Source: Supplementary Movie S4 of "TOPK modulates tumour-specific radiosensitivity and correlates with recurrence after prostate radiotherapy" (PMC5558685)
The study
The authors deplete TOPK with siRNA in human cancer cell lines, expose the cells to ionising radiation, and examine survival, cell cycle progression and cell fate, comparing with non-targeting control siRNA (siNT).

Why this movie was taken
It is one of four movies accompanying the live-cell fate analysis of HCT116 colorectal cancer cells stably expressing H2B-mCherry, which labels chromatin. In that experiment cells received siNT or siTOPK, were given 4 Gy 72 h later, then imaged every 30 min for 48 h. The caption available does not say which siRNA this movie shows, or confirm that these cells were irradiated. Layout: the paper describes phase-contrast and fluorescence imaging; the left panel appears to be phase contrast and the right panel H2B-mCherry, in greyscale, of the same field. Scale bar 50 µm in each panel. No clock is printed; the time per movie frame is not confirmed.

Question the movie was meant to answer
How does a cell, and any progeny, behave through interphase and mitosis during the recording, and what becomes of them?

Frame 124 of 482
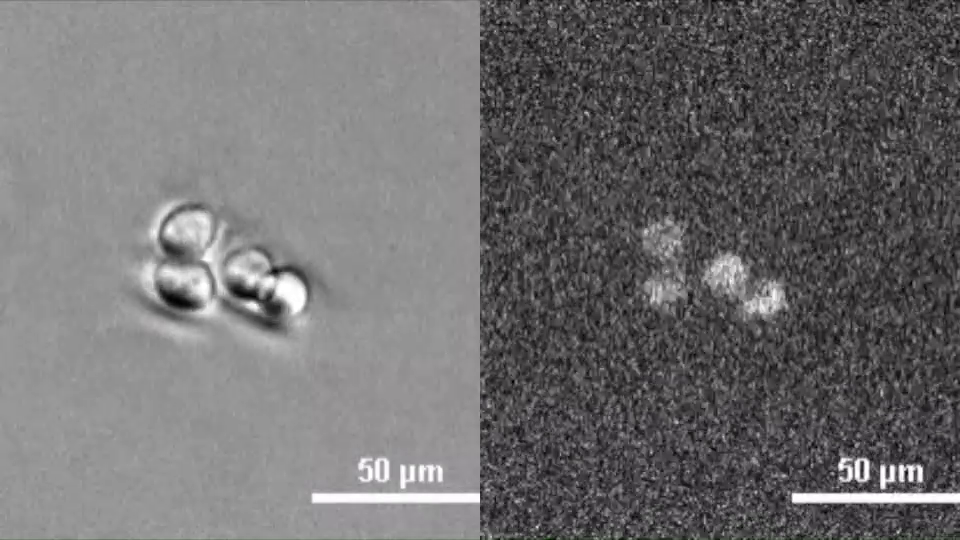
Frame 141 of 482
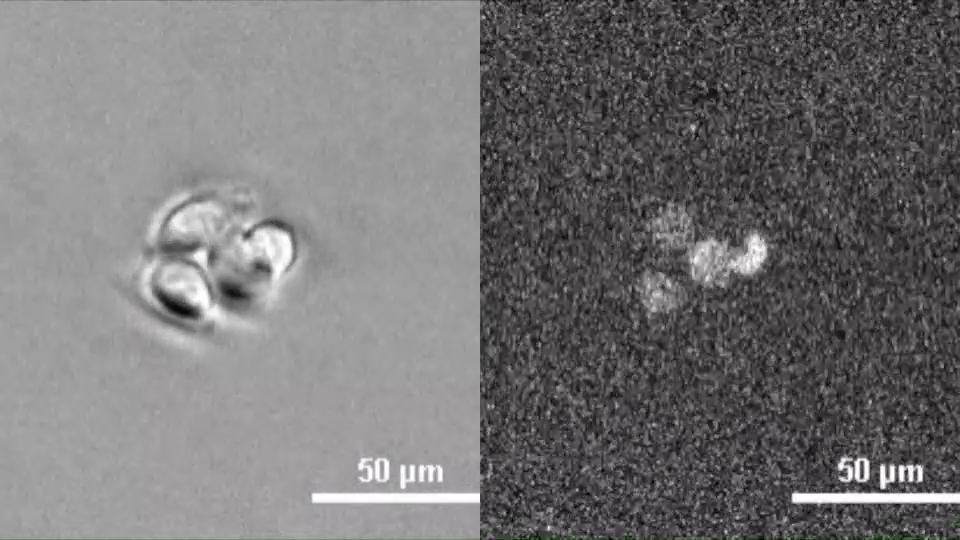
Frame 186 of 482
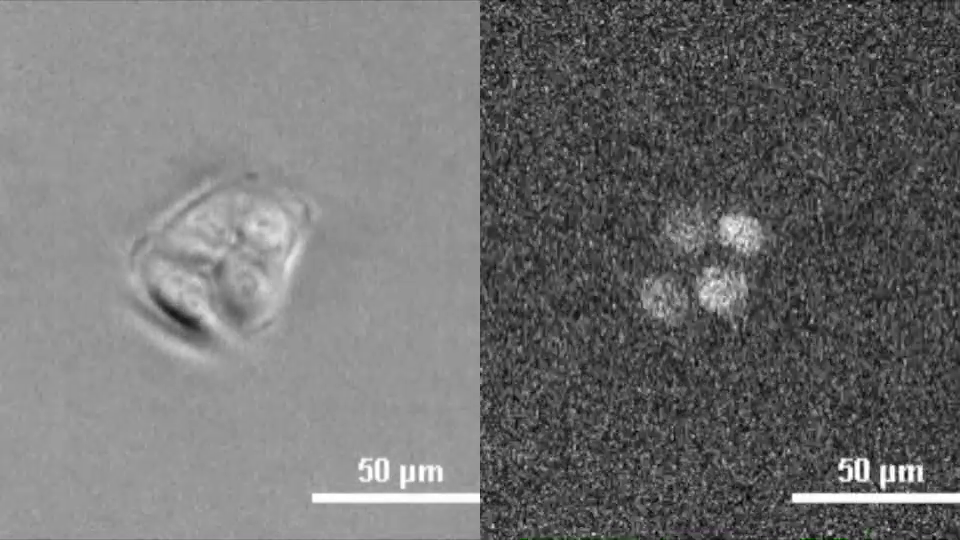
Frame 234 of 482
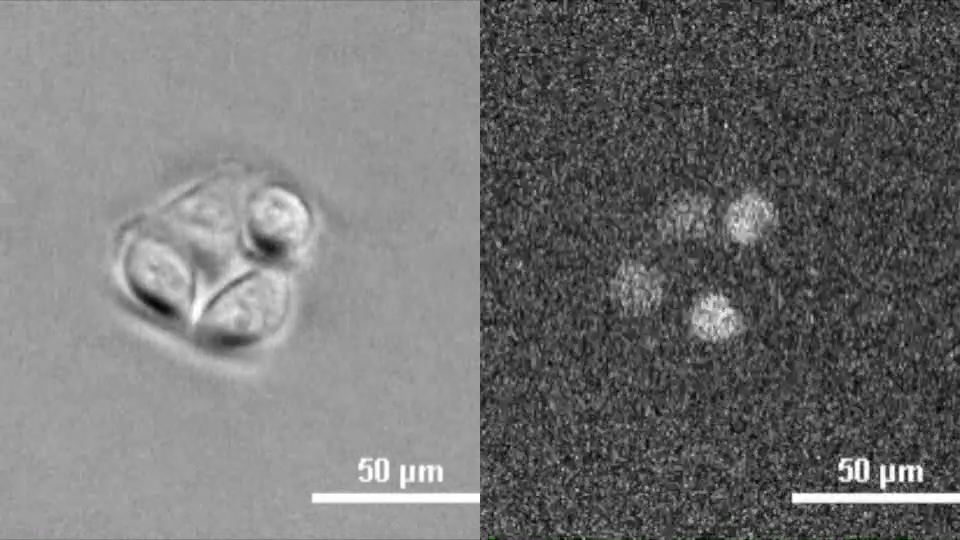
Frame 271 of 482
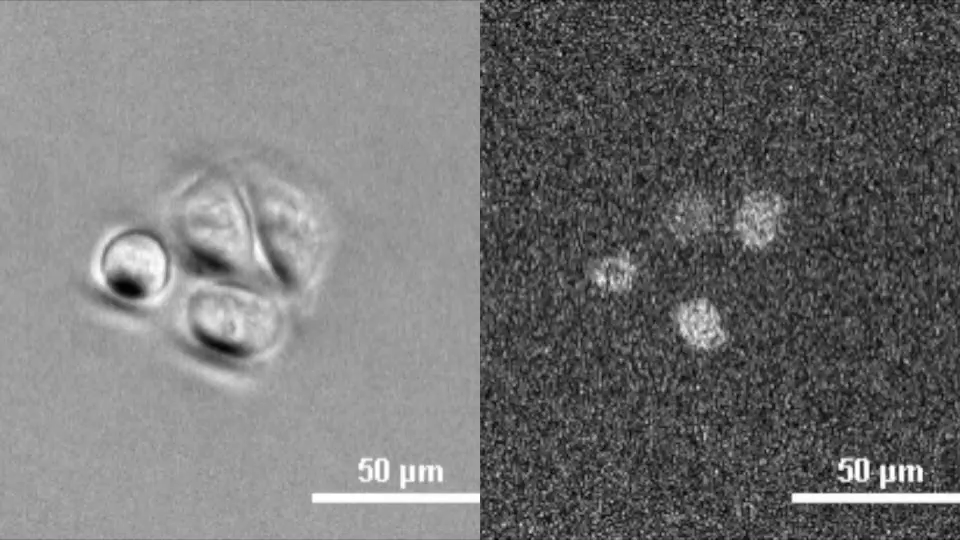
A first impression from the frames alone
The daughter that was perched and nuclear-deformed after birth is the one whose cell cycle is later delayed. Seen: three of the four second-generation cells reach anaphase about 195-213 frames after birth (274, 284 and 286-289). The fourth takes about 265 frames, dividing some 70 frames after her sister. Following the lineage back, the late cell is the daughter that at frames 124-141 was still round, perched outside her sister and carrying a bright crescent-shaped nucleus. She also rounded again temporarily around frames 218-234. The three tight cycles make hers look like a discrete delay rather than broad scatter. Inference: late adhesion or nuclear squeezing early in G1 could have postponed S-phase entry, or unequal inherited damage or p21 could have caused both the odd nucleus and the delay. Anchorage is known to be needed for G1 progression in many cells, though transformed cells are often less dependent on it. This is one pair, and the siRNA and irradiation are unknown.

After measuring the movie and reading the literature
One sister cell divides seven hours later
In one colony of irradiated, TOPK-depleted colon cancer cells, one of four second-generation cells took 26.5 hours to divide against about 20 hours for the other three; she had a bright, indented nucleus when young, but with a single case the movie cannot say whether the two are linked.

What cannot be answered comes first. Linking early shape to a later delay needs many sister pairs, a phase marker, damage and p21 markers, and untreated controls. None is available. The evidence is one late cell of four, in one of two sister pairs, in one movie.

That one case is real. The movie holds 193 distinct images repeated two or three times each; its legend gives 15 min intervals and TOPK-depleted, irradiated cells, which settles the treatment and clock the first reader lacked. Cells divide at f74 and f89. Three of their four daughters divide after 20.0, 21.25 and 19.5 h, the fourth after 26.5 h; sister gaps are 1.25 h and 7 h. The late cell is the outer, perched daughter; an identity swap is unlikely because the nuclei stay at least 39 px apart over f111-271. Her young nucleus was more elongated (0.68 v 0.42) and brighter at its peak, with similar total H2B. The crescent had gone by 6.5-7.5 h, though mild elongation persisted and solidity hardly differed.

Measurements on poor attachment as the cause are mixed. For it, she is more rounded than her sister early and again at f204-236. Against it, she is flatter at f154-176, the sister re-rounds later, and left-lower is the most rounded of the four over f139-261 yet divides at 20 h. The index is crude. Cycling cells can progress without spreading, while nuclear flattening helps S entry in HeLa. So attachment and squeezing are unsupported, not refuted.

Where in the cycle she waited is also open. Her H2B signal and nuclear area lag her sister's, as late S entry would give, but H2B also fails to rise in two cells that divide, and area follows spreading. The other three movies show no completed birth-to-division cycle and contain no control.

The likeliest reading, inferred from other work, is sister divergence after irradiation of the mother, as a lineage study with 4 Gy found, perhaps aided by the delayed G1 exit this paper reports for TOPK loss. Against it, the other pair here stayed concordant, and untreated HCT116 sisters usually match.

The paper does not report this cell. Fig 3A plots only the first daughter to act, so a late sister is left out. This is one further example of a known kind, with low interest.

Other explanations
1) Late or unstable attachment delayed S entry (about 15%). FOR: she is perched at f111-146; her contrast index is above her sister's at f111-136 (61.5 v 55.3), f204-216 (35.7 v 26.4) and f219-236 (40.5 v 34.2). AGAINST: she is flatter than her sister at f154-176 (32.9 v 45.1), about equal at f139-151 and f179-201; left-lower has the highest index of the four from f139 to f261 (41-54) and divides at 20.0 h; the sister also re-rounds (24 to 45 over about f204-261). The index is crude and includes neighbour edges. Cycling cells can complete the cycle unspread when actin is disrupted. 2) Early nuclear deformation postponed S entry (about 10%). FOR: order of events; nuclear shape affects G1/S in HeLa, though there flattening promotes it. AGAINST: no second case; the crescent resolves by 6.5-7.5 h, but the mild elongation that persists leaves this open. 3) Coincidence of odd nucleus and delay: an odd cell is the late one by chance 1 time in 2 within the pair, 1 in 4 among the four; compatible with the best explanation. 4) Identity swap: about 3%. 5) Chromosome mis-segregation or focus effects (remaining about 7%): gross imbalance is disfavoured by equal early H2B; small imbalance is not; peak brightness may partly reflect focus or compaction.

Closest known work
Nearest: PMC12176655 (opened, passages): irradiation (4 Gy) or replication stress in the mother raises sister asymmetry and disturbs the next cycle; many pairs and markers, mainly U-2 OS with RPE-1. Left as new here: only one HCT116 example with TOPK depletion and an early perched, indented nucleus. PMC6299096 (opened, passages): HCT116 sister intermitotic times correlate 0.73 untreated (80 pairs); no irradiation or nuclear shape in the passages read. PMC3535415 (opened, passages): cycling cells proceed without spreading under actin drugs; not sister-based. PMC6726894 (opened, passages): nuclear flattening promotes G1/S in HeLa. PMC5364389 (not opened, abstract): mother S-phase damage raises p21 in daughters and mediates G1 arrest. PMC4472673 (not opened, abstract): FUCCI HeLa irradiated in different phases.

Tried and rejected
Integrated H2B as DNA content: rejected, it does not rise in two cells that divide. Nuclear area as phase marker: rejected, confounded by spreading. Solidity as crescent measure: does not separate the sisters, so the crescent rests on early eccentricity, peak brightness and visual shape. Frame-wise p values: set aside, one pair. Third generation: several newborns stay perched or overlapped, the right-inner cell's daughters until about f411, but no third-generation division was seen before the end, so the link could not be tested. S1-S3 as repeats: no completed cycle seen. Searches for perching or post-mitotic spreading against sister cycle length returned no direct precedent in titles and abstracts; that is a limited search.

